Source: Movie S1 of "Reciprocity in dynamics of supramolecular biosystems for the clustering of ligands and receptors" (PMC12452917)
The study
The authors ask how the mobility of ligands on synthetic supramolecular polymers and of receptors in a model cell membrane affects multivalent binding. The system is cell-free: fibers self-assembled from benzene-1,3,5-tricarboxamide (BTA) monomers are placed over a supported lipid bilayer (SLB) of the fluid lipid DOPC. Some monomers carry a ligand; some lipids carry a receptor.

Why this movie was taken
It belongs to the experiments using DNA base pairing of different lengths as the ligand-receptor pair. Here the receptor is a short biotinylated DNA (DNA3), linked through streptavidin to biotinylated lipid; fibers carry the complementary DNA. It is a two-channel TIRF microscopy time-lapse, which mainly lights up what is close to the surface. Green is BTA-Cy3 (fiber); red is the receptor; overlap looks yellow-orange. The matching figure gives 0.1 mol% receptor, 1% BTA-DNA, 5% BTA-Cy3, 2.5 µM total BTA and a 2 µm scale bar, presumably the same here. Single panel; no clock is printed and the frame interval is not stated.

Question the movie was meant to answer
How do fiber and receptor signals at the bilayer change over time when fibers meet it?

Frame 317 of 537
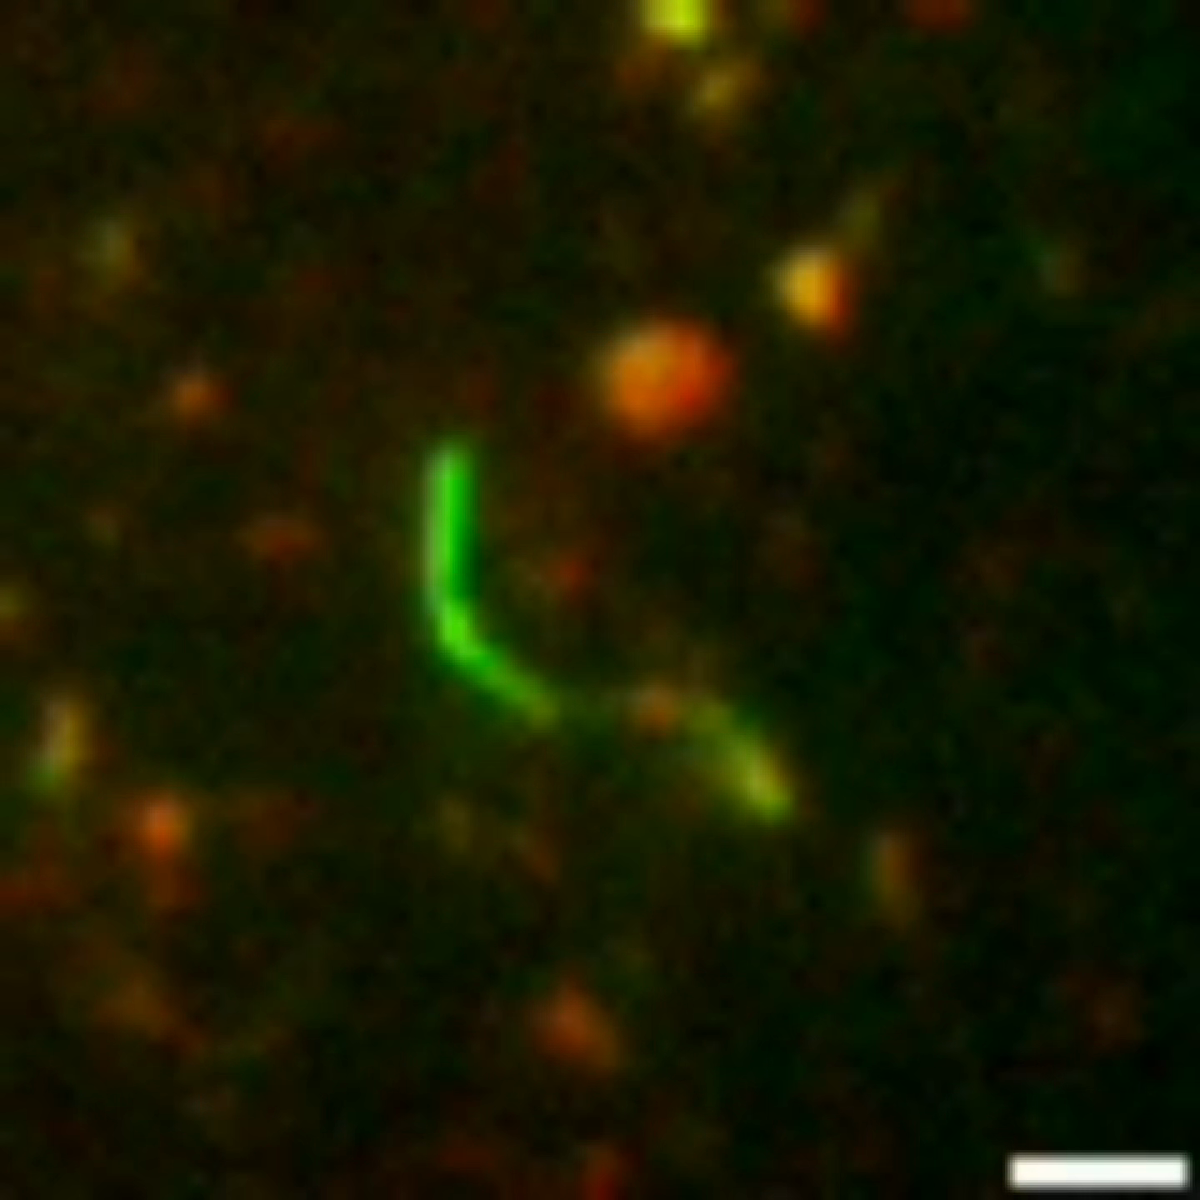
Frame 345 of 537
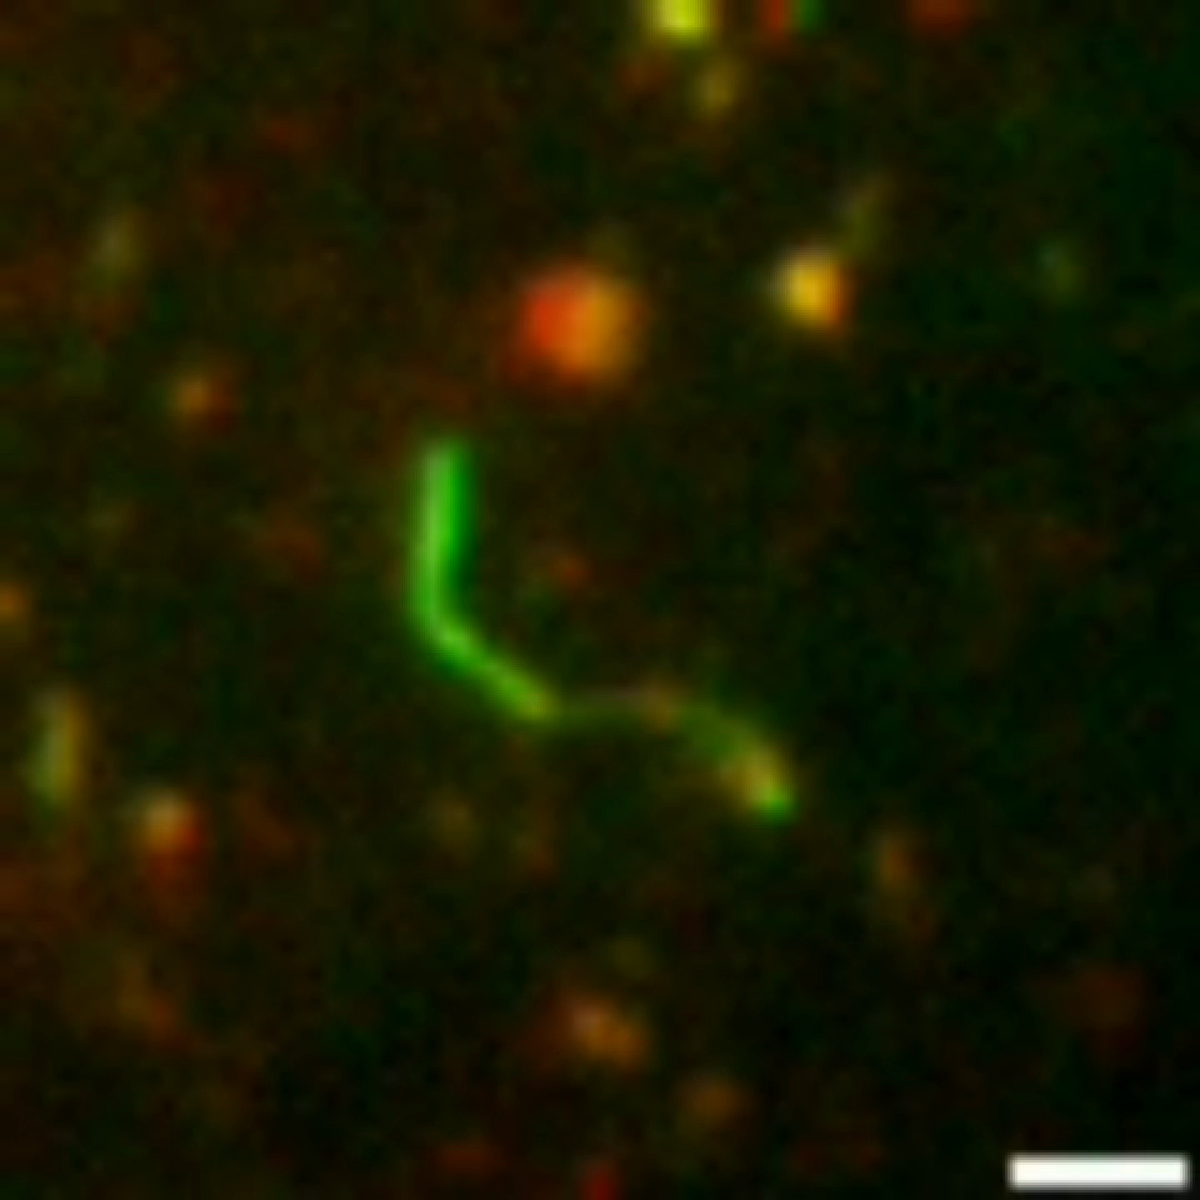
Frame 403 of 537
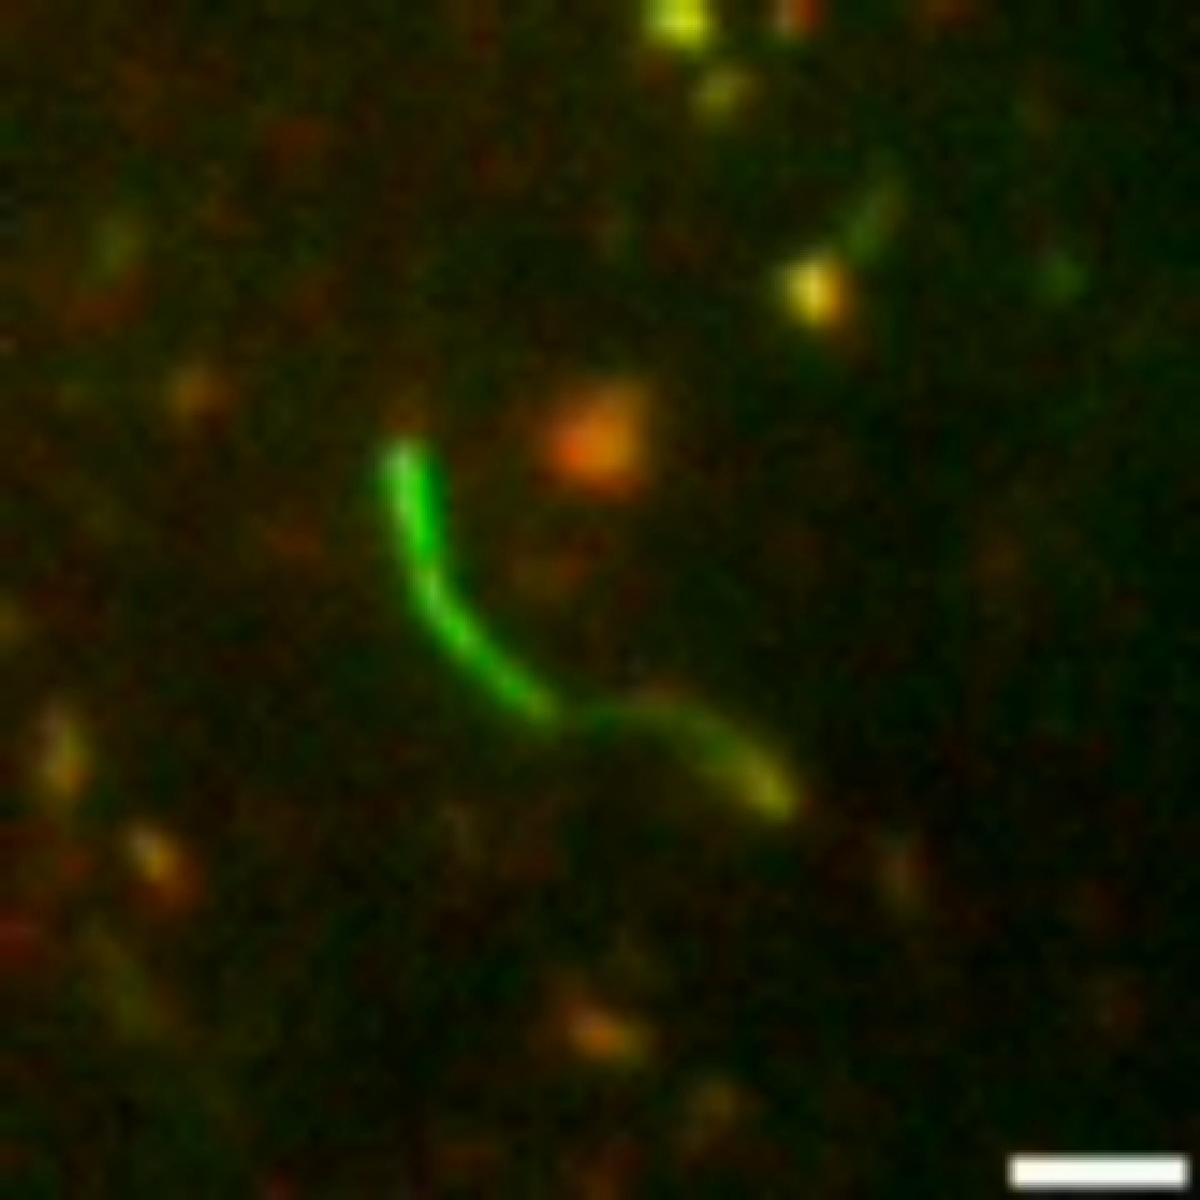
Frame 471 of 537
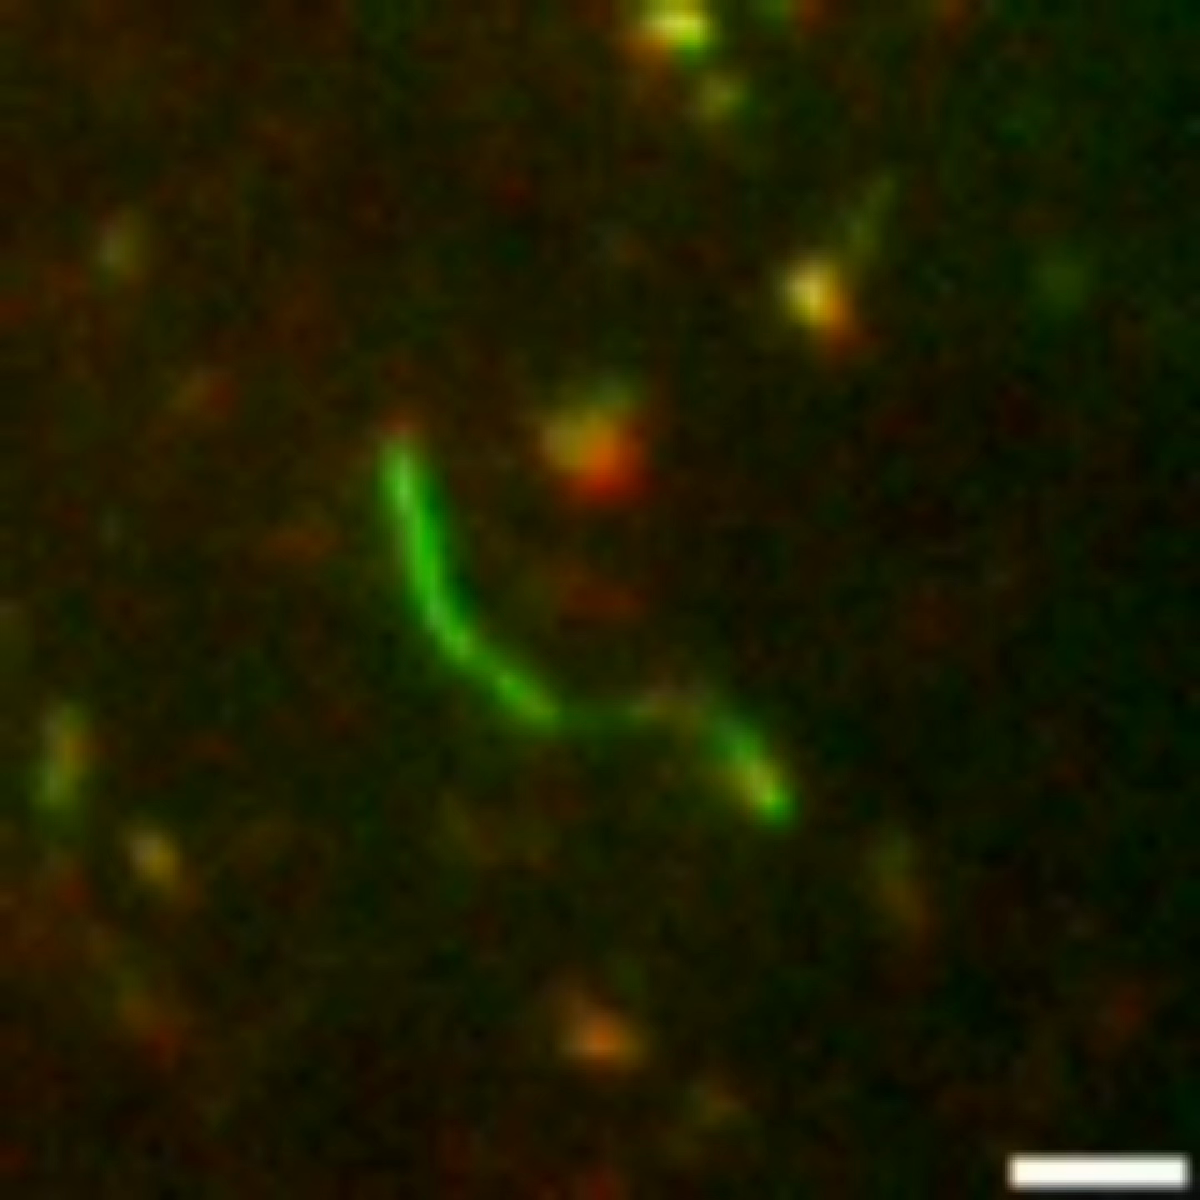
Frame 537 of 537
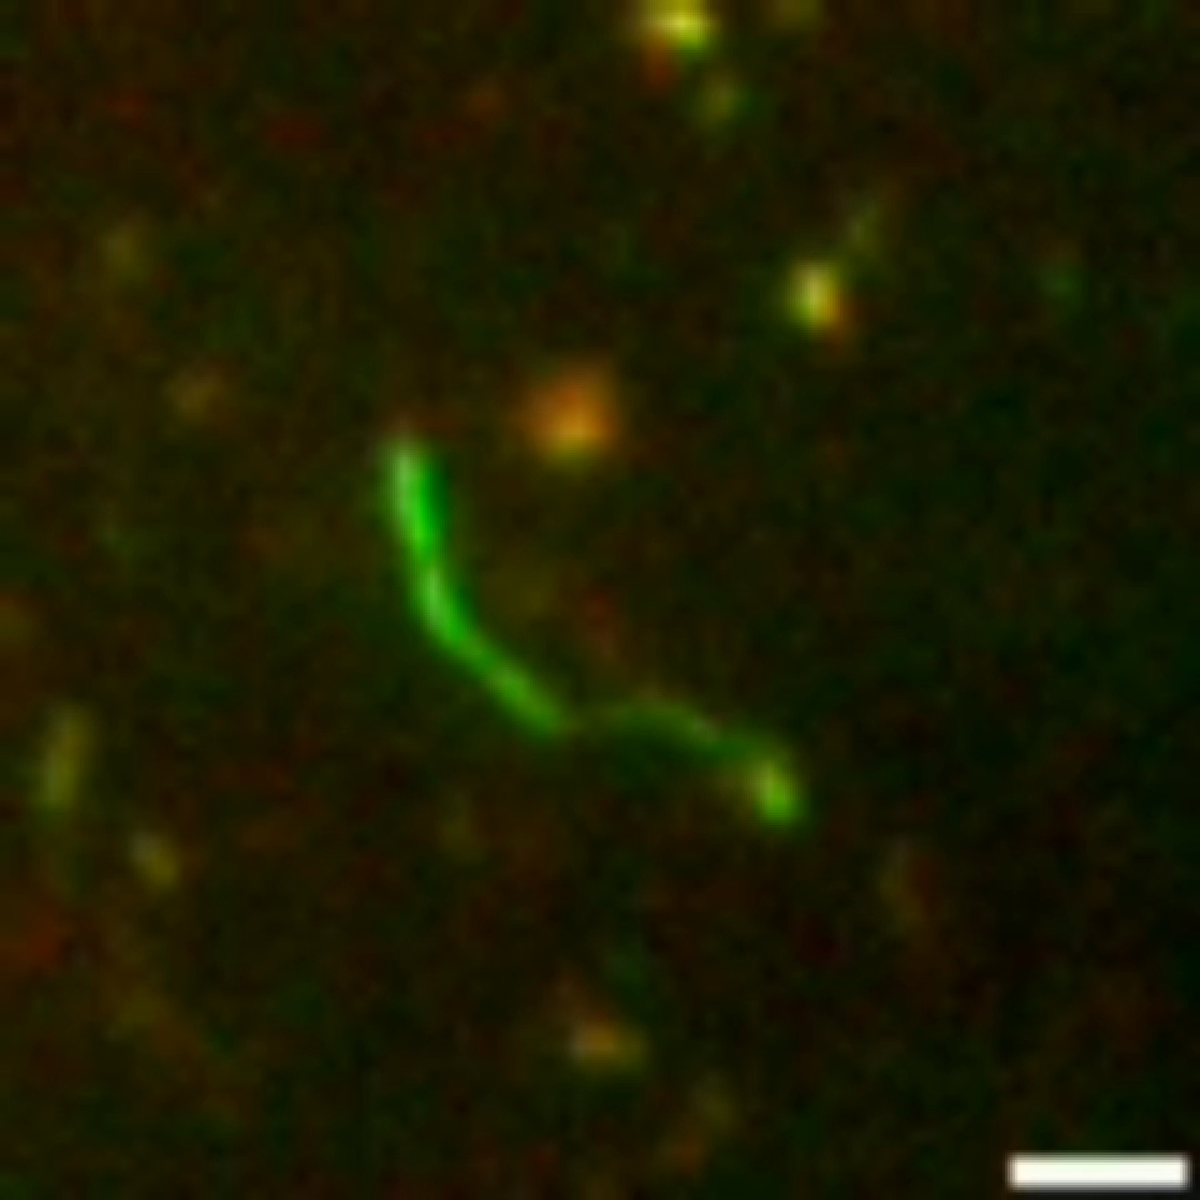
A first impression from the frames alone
The outer arm stays down for about 250 frames with no detectable receptor line beneath it. Seen: the arm stays sharp and near the bilayer to the end of the movie. Receptor is visible at the bend and faintly at the tip, while the stretch between shows no sustained gain. The inner half, by contrast, gained a weak receptor line as it settled. Inference: stable attachment is separated from bulk receptor recruitment here. Possible causes are a few unseen duplexes, confinement between two anchors, nonspecific adhesion, a ligand-poor segment, or a receptor pool too bleached to report new arrivals. The last matters because the arm settled late, when diffuse receptor signal was already low.

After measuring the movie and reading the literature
Fiber arm settles with little visible receptor beneath
In one movie of one synthetic fiber, the end that settled last onto a model membrane showed less receptor signal than the part that settled earlier, in 112 of 112 frames at first but less consistently later; this fits the paper's own picture of clustered and bare stretches, and compression and fading mean the stretch cannot be called receptor-free.

A fiber carrying short DNA ligands settles on a fluid bilayer. One end and the inner half attach first and show receptor along them; the outer arm comes down late. The first reader saw it stay down for about 250 frames with no receptor line, and proposed that stable attachment is separated from bulk recruitment. This is one arm of one fiber in the only movie.

The settling is real but slower than described. Brightness rises and steadies from frame 284, yet the arm keeps swinging until about 395 and is truly still only from 396. It had touched down briefly near frame 200.

The receptor claim must be narrowed first by what speaks against it. Red on the arm is matched or exceeded by 38 of 300 randomly shifted paths, and even the inner half by 22 of 300. Under the arm, red is clipped to zero in 41-53% of profiles in frames 284-399, and false blue appears although there is no blue dye. After subtracting that false blue, no arm red remains. So the movie cannot show either a weak line or its absence.

What survives is a relative difference. The arm is below the inner half in 112 of 112 frames from 284 to 395, then in 101 of 142 frames. The early contrast also holds in unclipped profiles, 208 against 514. Later the inner half loses 90% of its red, so the difference shrinks just when the arm becomes still. The authors' separate red panels agree: arm nearly dark at 156 s, a faint trace at 172 s, everything dim at 210 s.

One red spot appeared at the bend ten frames before the arm settled, so new red could still be seen there. A single spot does not calibrate the mobile receptor pool, so bleaching remains a serious rival.

The best reading is ordinary for this system: receptor clusters separated by receptor-poor stretches. The paper says so, describing 'alternating clustered and floating segments' and discontinuous receptor in STORM, draws it in Fig. 2, and marks the bend and tip of this fiber as new binding sites. A second fiber in Fig. S33 looks similar by eye. Fig. S30, where more fibers are bound after DNA3-biotin is added, argues against purely nonspecific adhesion.

Untested: what holds the arm. End clusters, a few unseen duplexes, ligand depletion and dark receptors are not separated here. New beyond the paper is only the measured difference for one arm. An unbleached second receptor label is the deciding test.

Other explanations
1. Receptor is under the arm but hidden by bleaching and compression (about 30% as the main cause). For: most red spots fade two-fold or more between frames 284 and 507; inner half loses 90% of its red; arm red clipped in up to 53% of profiles; faint trace along the arm at 172 s in Fig. S32; dark newcomers from a bleached mobile pool would look the same. Against: inner half still bright and the bend gaining red at settling; unclipped profiles keep the deficit. One bend spot cannot calibrate the mobile pool.
2. Ligand-poor arm because ligands gathered at the clusters (about 8%). Fits the paper's ligand-enrichment idea; ligand is unlabelled, so it cannot be separated from the best reading.
3. Nonspecific adhesion (about 7%). For: would need no receptor. Against: in Fig. S30 few fibers are bound before DNA3-biotin is added and more after; no attachment at low ligand and receptor (biotin system). No ligand-free control for this fiber.

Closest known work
PMC12452917 (source, opened) is the nearest: same fiber, and it states clustered anchors alternating with floating segments, with partial attachment and receptors only at anchoring sites at intermediate density (biotin system). Left over as new: only the quantified arm/inner difference and the timing of one arm in one movie. 
PMC5754363 (opened, passages only): BTA-DNA polymers recruiting proteins that redistribute along the fiber; no membrane or adhesion. 
PMC11484159 (abstract opening only): surface binding by DNA nanostars with few ligands; no fiber imaging. 
PMC4238058 (abstract opening only): receptor clustering by multivalent proteins on bilayers; different system.

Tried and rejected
Black strip as receptor exclusion: rejected, it is paired with false blue and clipped red. Green bleed-through: not the source, free fiber gives about zero in 113-122, though one later window gave 132. Arm red as a proven weak line: rejected, 38 of 300 random paths match it and it vanishes after false-blue subtraction. Off-path check at five shifts is superseded by 300 random shifts. Tip gain as proof of a tip anchor: not accepted. Codec test is mild; two earlier attempts gave no output. 15-frame compression phase: no dependence. Spot time courses in a check used wrong coordinates; a check replaces them.

